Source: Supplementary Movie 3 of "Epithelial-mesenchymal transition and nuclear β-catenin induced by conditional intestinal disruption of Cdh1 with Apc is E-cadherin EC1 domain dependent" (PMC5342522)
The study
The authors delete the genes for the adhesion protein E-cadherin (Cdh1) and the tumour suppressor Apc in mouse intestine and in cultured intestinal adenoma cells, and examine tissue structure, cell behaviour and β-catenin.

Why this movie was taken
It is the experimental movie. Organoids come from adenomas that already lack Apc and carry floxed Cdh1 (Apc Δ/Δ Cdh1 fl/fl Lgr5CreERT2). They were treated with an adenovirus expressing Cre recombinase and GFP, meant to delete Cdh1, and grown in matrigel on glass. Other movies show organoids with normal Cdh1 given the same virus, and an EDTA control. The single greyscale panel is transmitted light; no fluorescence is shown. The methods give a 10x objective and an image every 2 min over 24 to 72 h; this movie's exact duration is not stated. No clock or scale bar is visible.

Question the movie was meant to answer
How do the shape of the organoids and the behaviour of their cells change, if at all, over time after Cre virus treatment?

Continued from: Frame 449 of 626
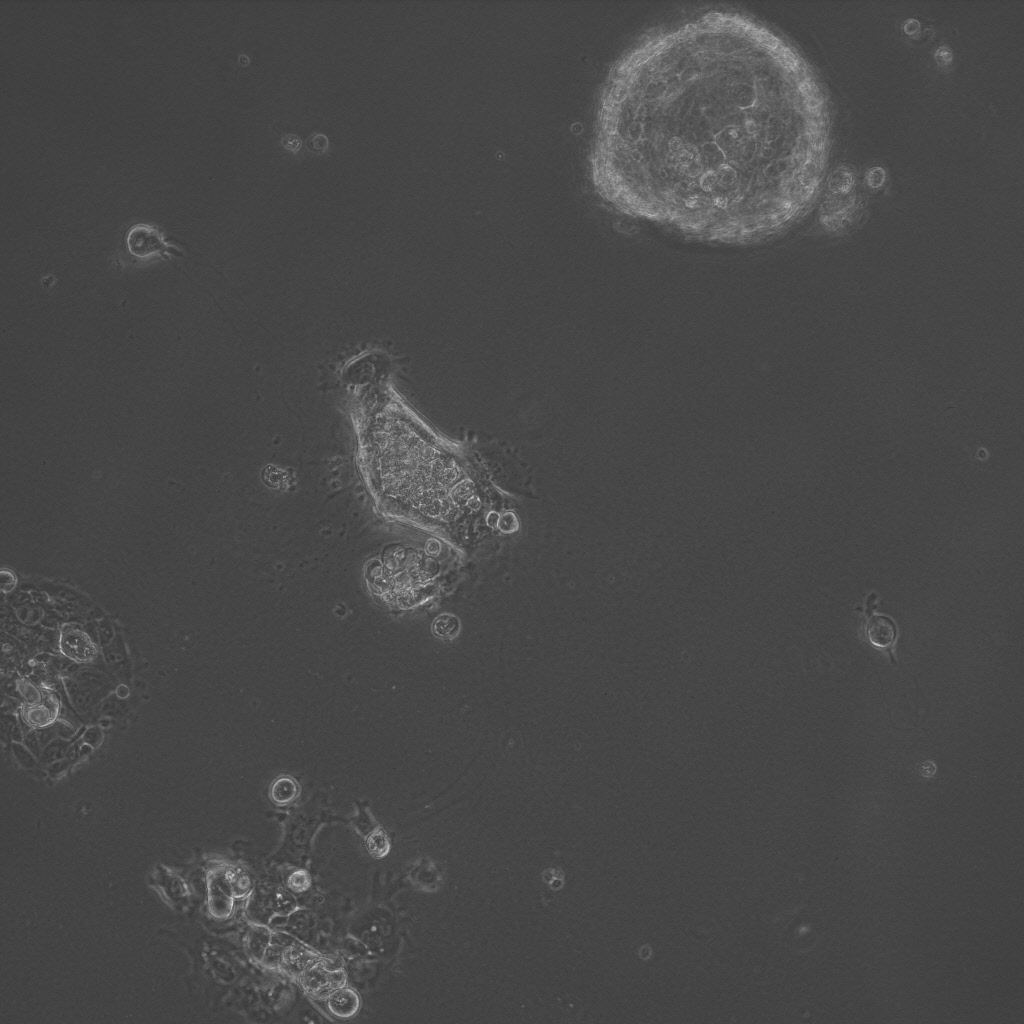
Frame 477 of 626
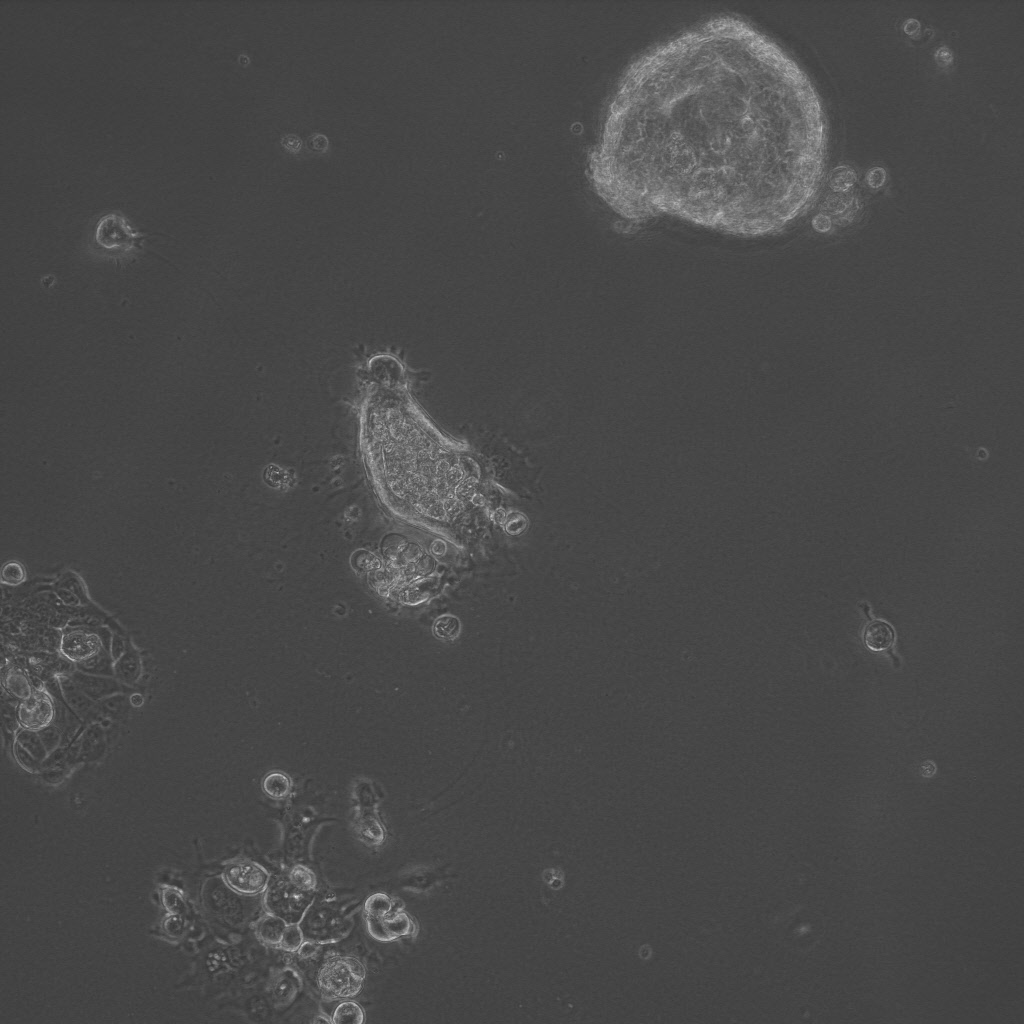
The largest cyst sinks a little further, then holds, angular, with a peak, a blunt corner and an inward-bowed lower wall; late in the interval it regains only a percent or two. Low lumen pressure probably now leaves actomyosin tension and anchorage to shape it, as in the smaller cyst, although its outline stays continuous. Incomplete resealing or reduced secretion could explain this.

In the loose group, another flat cell abruptly rounds into a large, smooth sphere, holds that shape for about half an hour, then indents on one side and becomes lobed. That order fits mitotic rounding and an uneven furrow; blebs or injury remain possible because daughters are not clear. The cell that furrowed before it flattens and spreads as one body, so it is alive and apparently undivided. The deeper strand breaks up into rounded cells, so its alignment was temporary.

The neighbouring group instead spreads as a sheet, its edge advancing with clearer cell borders, suggesting retained contacts. Below the smaller cyst, the ball loosens further, while the lone cell continues away.

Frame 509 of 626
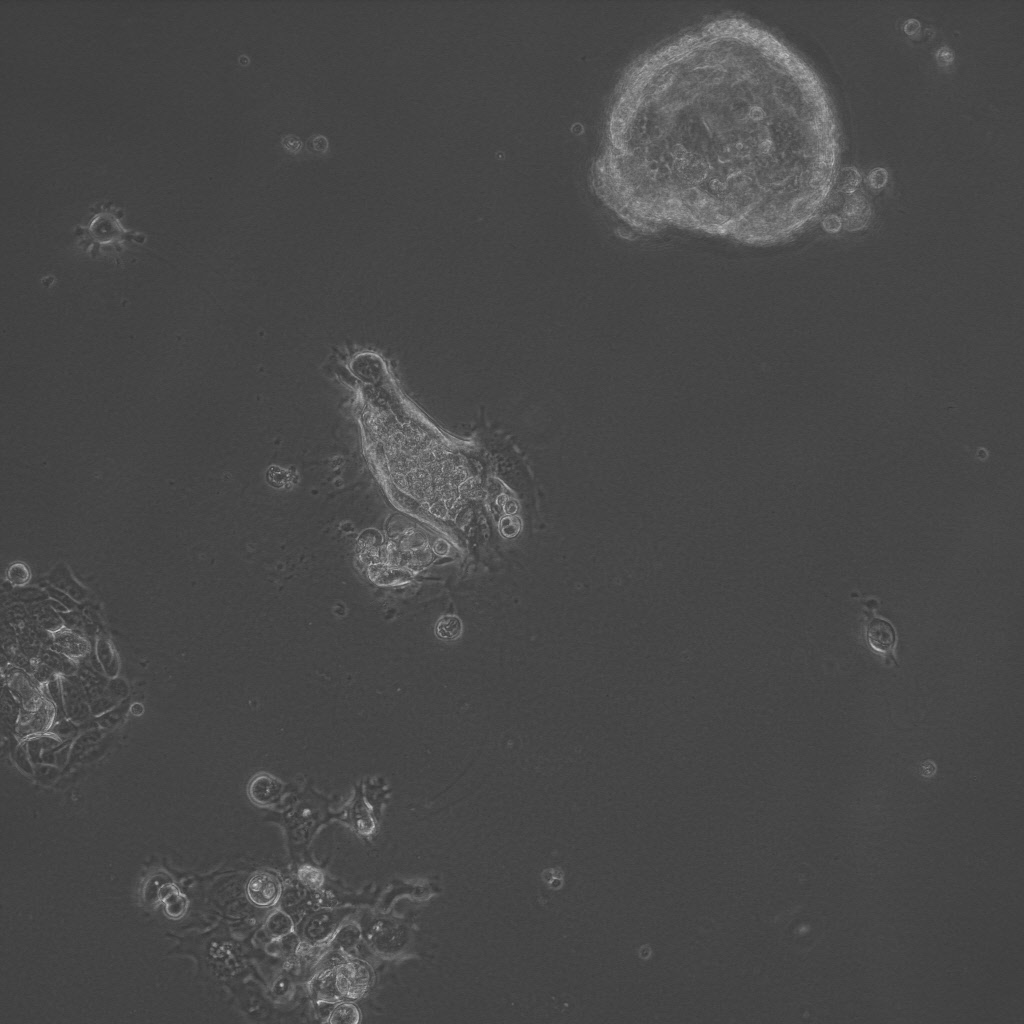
The largest cyst's slow recovery continues. It widens by a few percent, its inward-bowed lower wall relaxes and its corners soften, so the breach has probably resealed enough for fluid secretion to outpace leakage. The wall is still thick.

In the loose group, the furrowed cell divides into three main lobes, each with its own dark centre, and a small body parts from its side; the lobes then merge and flatten late into one large spread cell. Several lobes from one rounded cell fit a multipolar division, as expected if it carries extra centrosomes from an earlier failure, followed by furrow regression, but nuclei are not labelled. A second cell at the opposite edge then rounds into a smooth sphere and becomes two-lobed. A spread cell also bridges to a separated neighbour, so contacts re-form as well as break.

The neighbouring sheet's edge stops advancing and draws in slightly as marginal cells align along it. The smaller cyst's peak lengthens into a leaning, fringed neck, probably pulled by new anchorage. The lone cell nearly halts, protruding on several sides, so it has probably lost front-rear polarity.

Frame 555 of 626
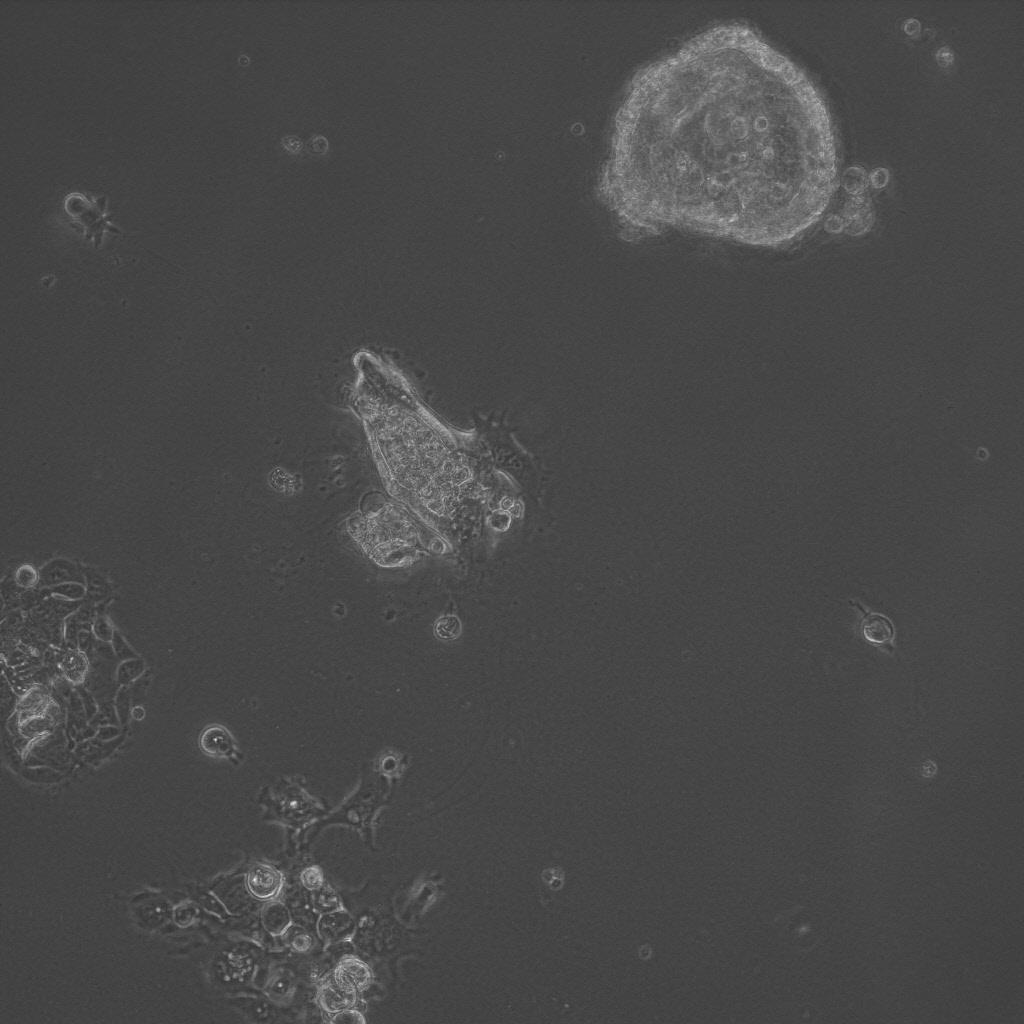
The loose group releases another cell, this time in a largely rounded form. A smooth cell buds outward from a spread cell, breaks contact about midway and then slows, trailing a short, ragged tail. Its smooth front suggests bleb-like, pressure-driven movement, though the mechanism is not visible. The bridge between spread cells survives, so contacts are lost selectively. The two-lobed cell I offered as a possible division becomes a small round body beside a flat neighbour already present, so division remains unproven.

The lone cell regains polarity late: a smooth round front emerges on one side, leaving spiky processes at its rear. In contrast, the neighbouring sheet advances together, its margin spreading with visible cell borders, and the ball below the smaller cyst compacts again. Both fit retained adhesion.

The largest cyst loses its recent gain: early in the interval it shrinks by about 4% within a few frames, and then refilling stalls. Its peak sharpens and its wall stays thick. A small leak, rather than only a balance of secretion and leakage, probably interrupts refilling. Rounded bodies now show within its outline, possibly shed cells.

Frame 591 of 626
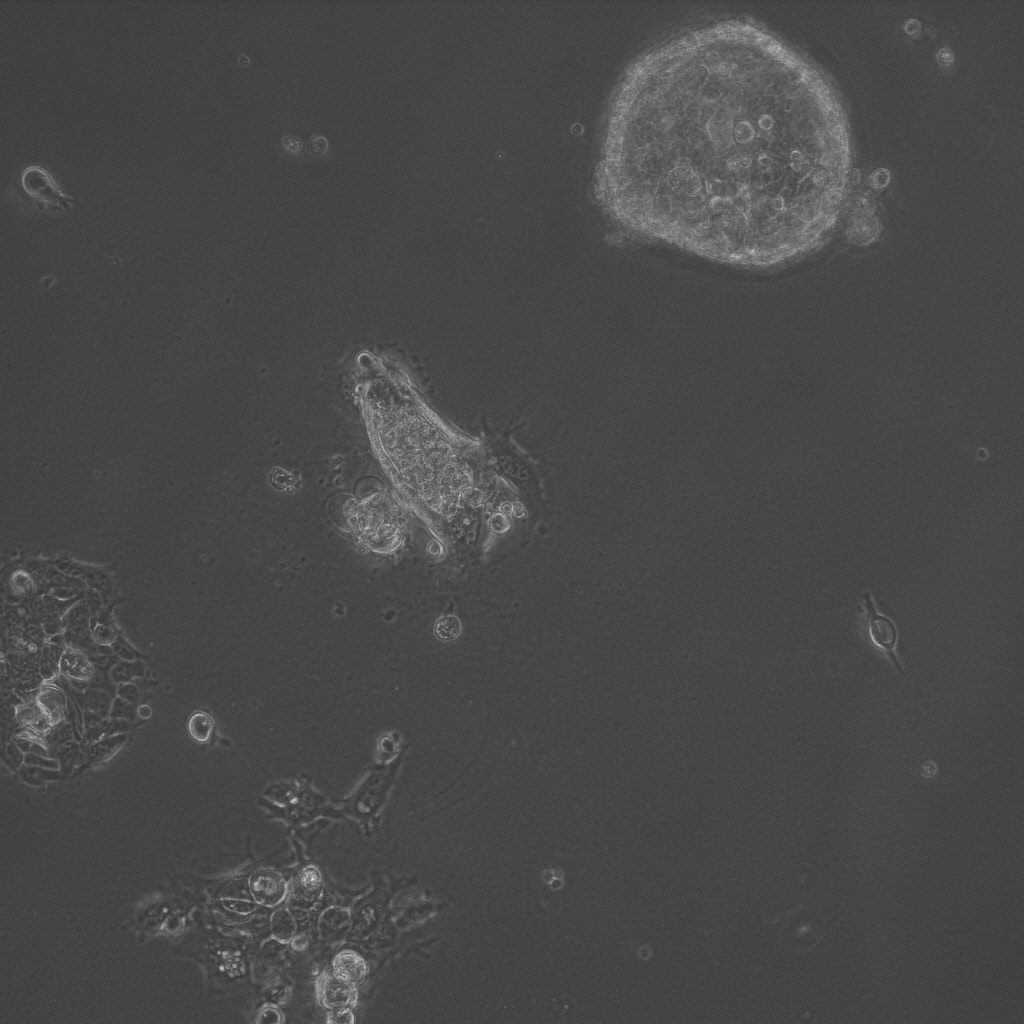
The largest cyst is refilling again, so the halt in my last note was a pause rather than a permanent balance of secretion and leakage. It widens steadily by nearly one-tenth, its peak rounds off, its lower wall bulges outward and its rim thins, as expected when lumen fluid re-stretches a cohesive epithelium. Rounded bodies remain visible within its outline, consistent with shed cells, though bodies above or below the wall would look alike.

The lone cell's recovered polarity now produces movement: after a slow start it travels away with a smooth front, and its spiky processes collapse into a short rear tail, probably as old adhesions release. The newest escapee advances only a little and leaves bits of its tail behind. The distant cell regrows two thin processes along roughly its former axis but barely moves, so polarising and migrating are separable.

The ball below the smaller cyst rounds into a lumpy cluster with clear spheres at its edge, while the neighbouring sheet keeps its cell borders. Cohesive and solitary behaviours still coexist, which fits patchy Cdh1 loss without proving it.

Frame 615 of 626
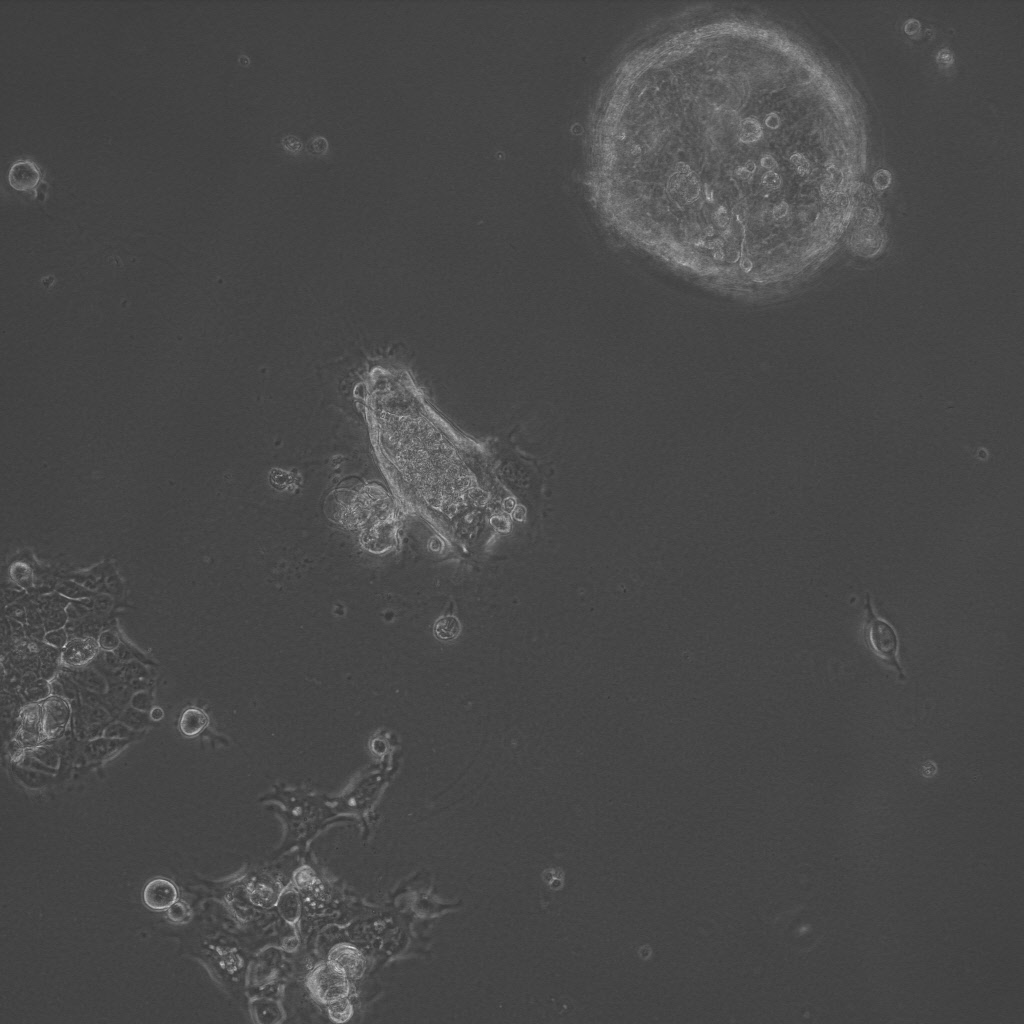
The largest cyst interrupts and then speeds its refilling. It dips by about 3% near frames 595-599, probably a small leak, then widens quickly, gaining about one-tenth over the whole interval and losing its remaining angles to become almost round. Lumen pressure again outweighs wall tension and anchorage, so its third collapse left an epithelium that can still seal. Within its outline, a small round body moves to the lower rim on a lengthening thin thread. This is probably a cell drawing out a retraction fibre as the wall stretches, though whether it lies inside or on the surface is unclear.

In the loose group, a flat cell at the outer edge abruptly becomes a smooth sphere with a smaller body beside it. Mitotic rounding, as in the cells that furrowed earlier, or released matrix adhesion would fit; injury remains possible. The spread-cell bridge persists.

The lone cell rounds up after a short advance, again losing polarity. The smaller cyst's neck shortens and blunts, probably as an anchorage gives way, while the ball below it separates into lobes, so its rounding was again temporary.

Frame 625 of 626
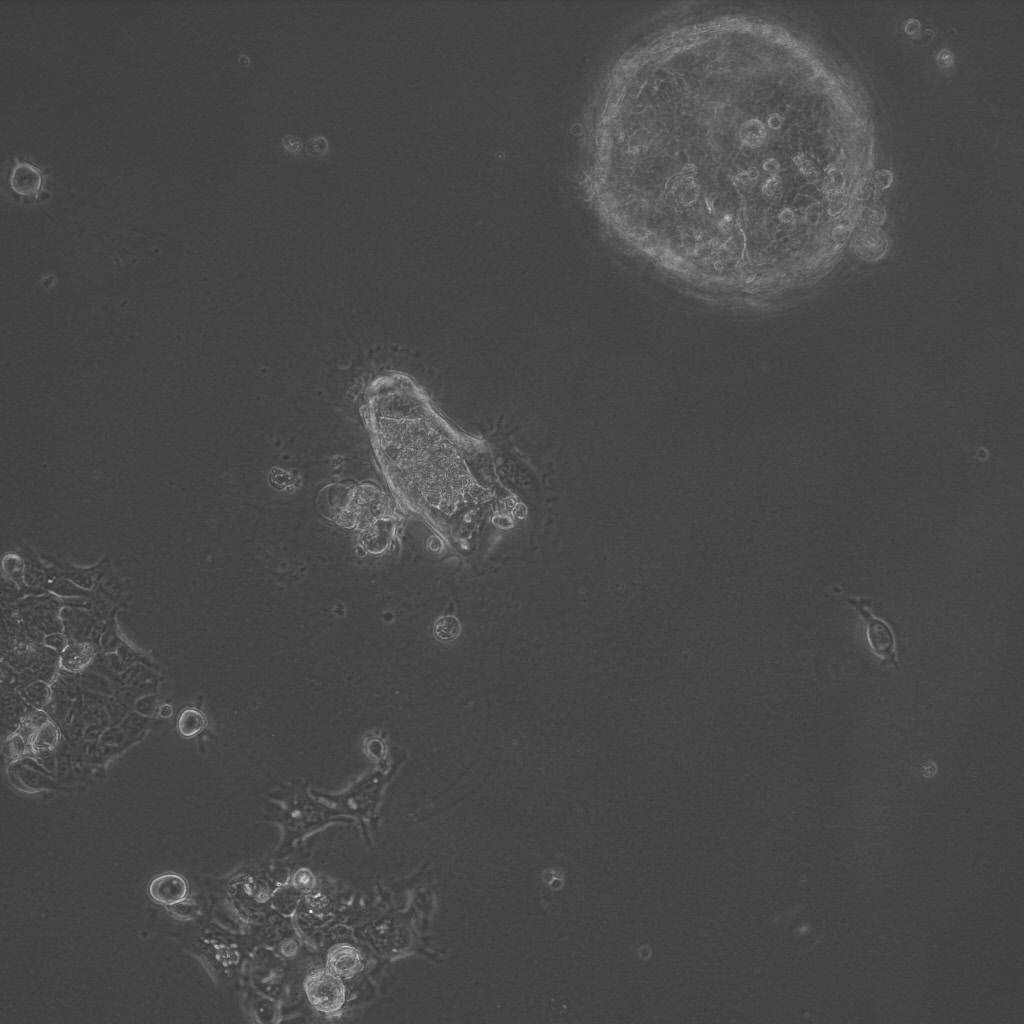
The largest cyst is still refilling as the movie ends. It widens by another few percent, its lower wall moves outward and the cobblestone of cell borders grows clearer, so lumen pressure is again stretching a sealed epithelium. The small body on the thread merges into the rim while its thread remains, probably by flattening there or leaving the focal plane.

The smaller cyst's neck rounds into a broad dome and its lower corner blunts, as released anchorage would allow, while its flank fringe persists. Below it, the lobes part further.

The distant cell extends one process in a new direction while the opposite one shortens, so its axis is not fixed by old matrix tracks. The lone cell becomes angular and spiky. In the loose group, the smooth sphere turns oval as its small companion flattens.

A cohesive cyst and sheet therefore end beside solitary cells. Patchy Cdh1 loss fits, but only a genotype or E-cadherin readout could show it.

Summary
Apc-deficient adenoma epithelium keeps its shape by balancing lumen pressure against cell-cell adhesion, actomyosin tension and matrix anchorage. These organoids resolve that balance differently (hours assume 2 min per frame). The largest cyst stays continuous and ends about 40% wider than it began. It deflates abruptly three times, at about frames 171-175 (6 h), 325-329 (11 h) and 423-435 (14 h), losing roughly 15-20% of its diameter each time. It refills promptly after the first two, but after the third only slowly, with smaller setbacks near frames 447-461, 511-517 and 595-599. The smaller cyst is already angular and anchored at frame 1. It repeatedly flattens and contracts, and between about frames 197 and 291 (7-10 h) its clear lumen fills with rounded bodies, although its wall holds. The loose group releases single cells from frames 41-85 (1-3 h) onward. They alternate between rounded and polarised states, and one crosses to the smaller cyst, pauses, then leaves. Several flat cells in that group round up abruptly, cleave into lobes, then respread as one cell. Meanwhile the neighbouring group spreads as a sheet with visible cell borders (frames 423-625, 14-21 h), and some cells in the loose group keep or re-form contacts.

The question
The movie answers partly. It shows that cell behaviour after Cre virus treatment is mixed: cells detach and migrate singly (frames 85, 119, 265, 367, 555), and one cyst loses its clear lumen (197 to 291), while the largest cyst still refills (591-625) and another group spreads cohesively (477, 625). Those are changes in shape and behaviour, but not a uniform collapse into single cells. In the paper's movie that appears, by file order, to be the virus-treated control with normal Cdh1, three cysts stay round and no cell leaves a migration track across the field, although a spread patch is present at its edge. That contrast supports a link between detachment and Cdh1 loss, but it compares one field with one field. Loose and rounded cells are present here at frame 1, so their onset is not captured; recombination is not visible and time since infection is unknown.

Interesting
1. The largest cyst repeatedly swells, bursts and refills. Lumen pressure may exceed wall strength, as modelled for other organoids [PMC7903752]. The presumed control cysts also deflate suddenly and refill, so the cycle does not require Cdh1 loss. I am confident of the cycle, less so of rupture. A lumen dye would reveal leaks; counting bursts in many cysts would test whether Cdh1 loss lowers the bursting threshold or slows resealing.

2. Cells in the loose group seem to fail division. At least four flat cells round up, furrow about 20-40 min later and then respread under one outline (about frames 159-235, 169-249, 307-351 and 415-465), and another forms three lobes that merge (453-505). I am confident of the shape sequence, moderately so of mitosis, and unsure of the cause: Apc loss, adhesion loss, virus or polyploidy are all possible. In breast cancer models, losing p120-catenin caused cytokinesis failure, whereas E-cadherin-deficient tumours lacked overt nuclear abnormalities [PMC5192218]. Imaging DNA and membrane together with a recombination reporter would settle it.

3. The smaller cyst loses its clear lumen without scattering. Cells may be shed inward, and anchorage and contraction may overcome lumen pressure. I am confident of the shape change, moderately so of either explanation. Confocal imaging with membrane and apical markers, plus integrin or myosin inhibition, would separate them.

4. Polarity and migration are separable: the distant cell repeatedly grows and retracts two processes yet barely travels, while the lone cell moves far between rounded pauses. Local matrix grip may differ between them. I am confident of the behaviour, not the cause. Tracking with actin and recombination reporters in matrigel of varied density would test matrix against genotype.

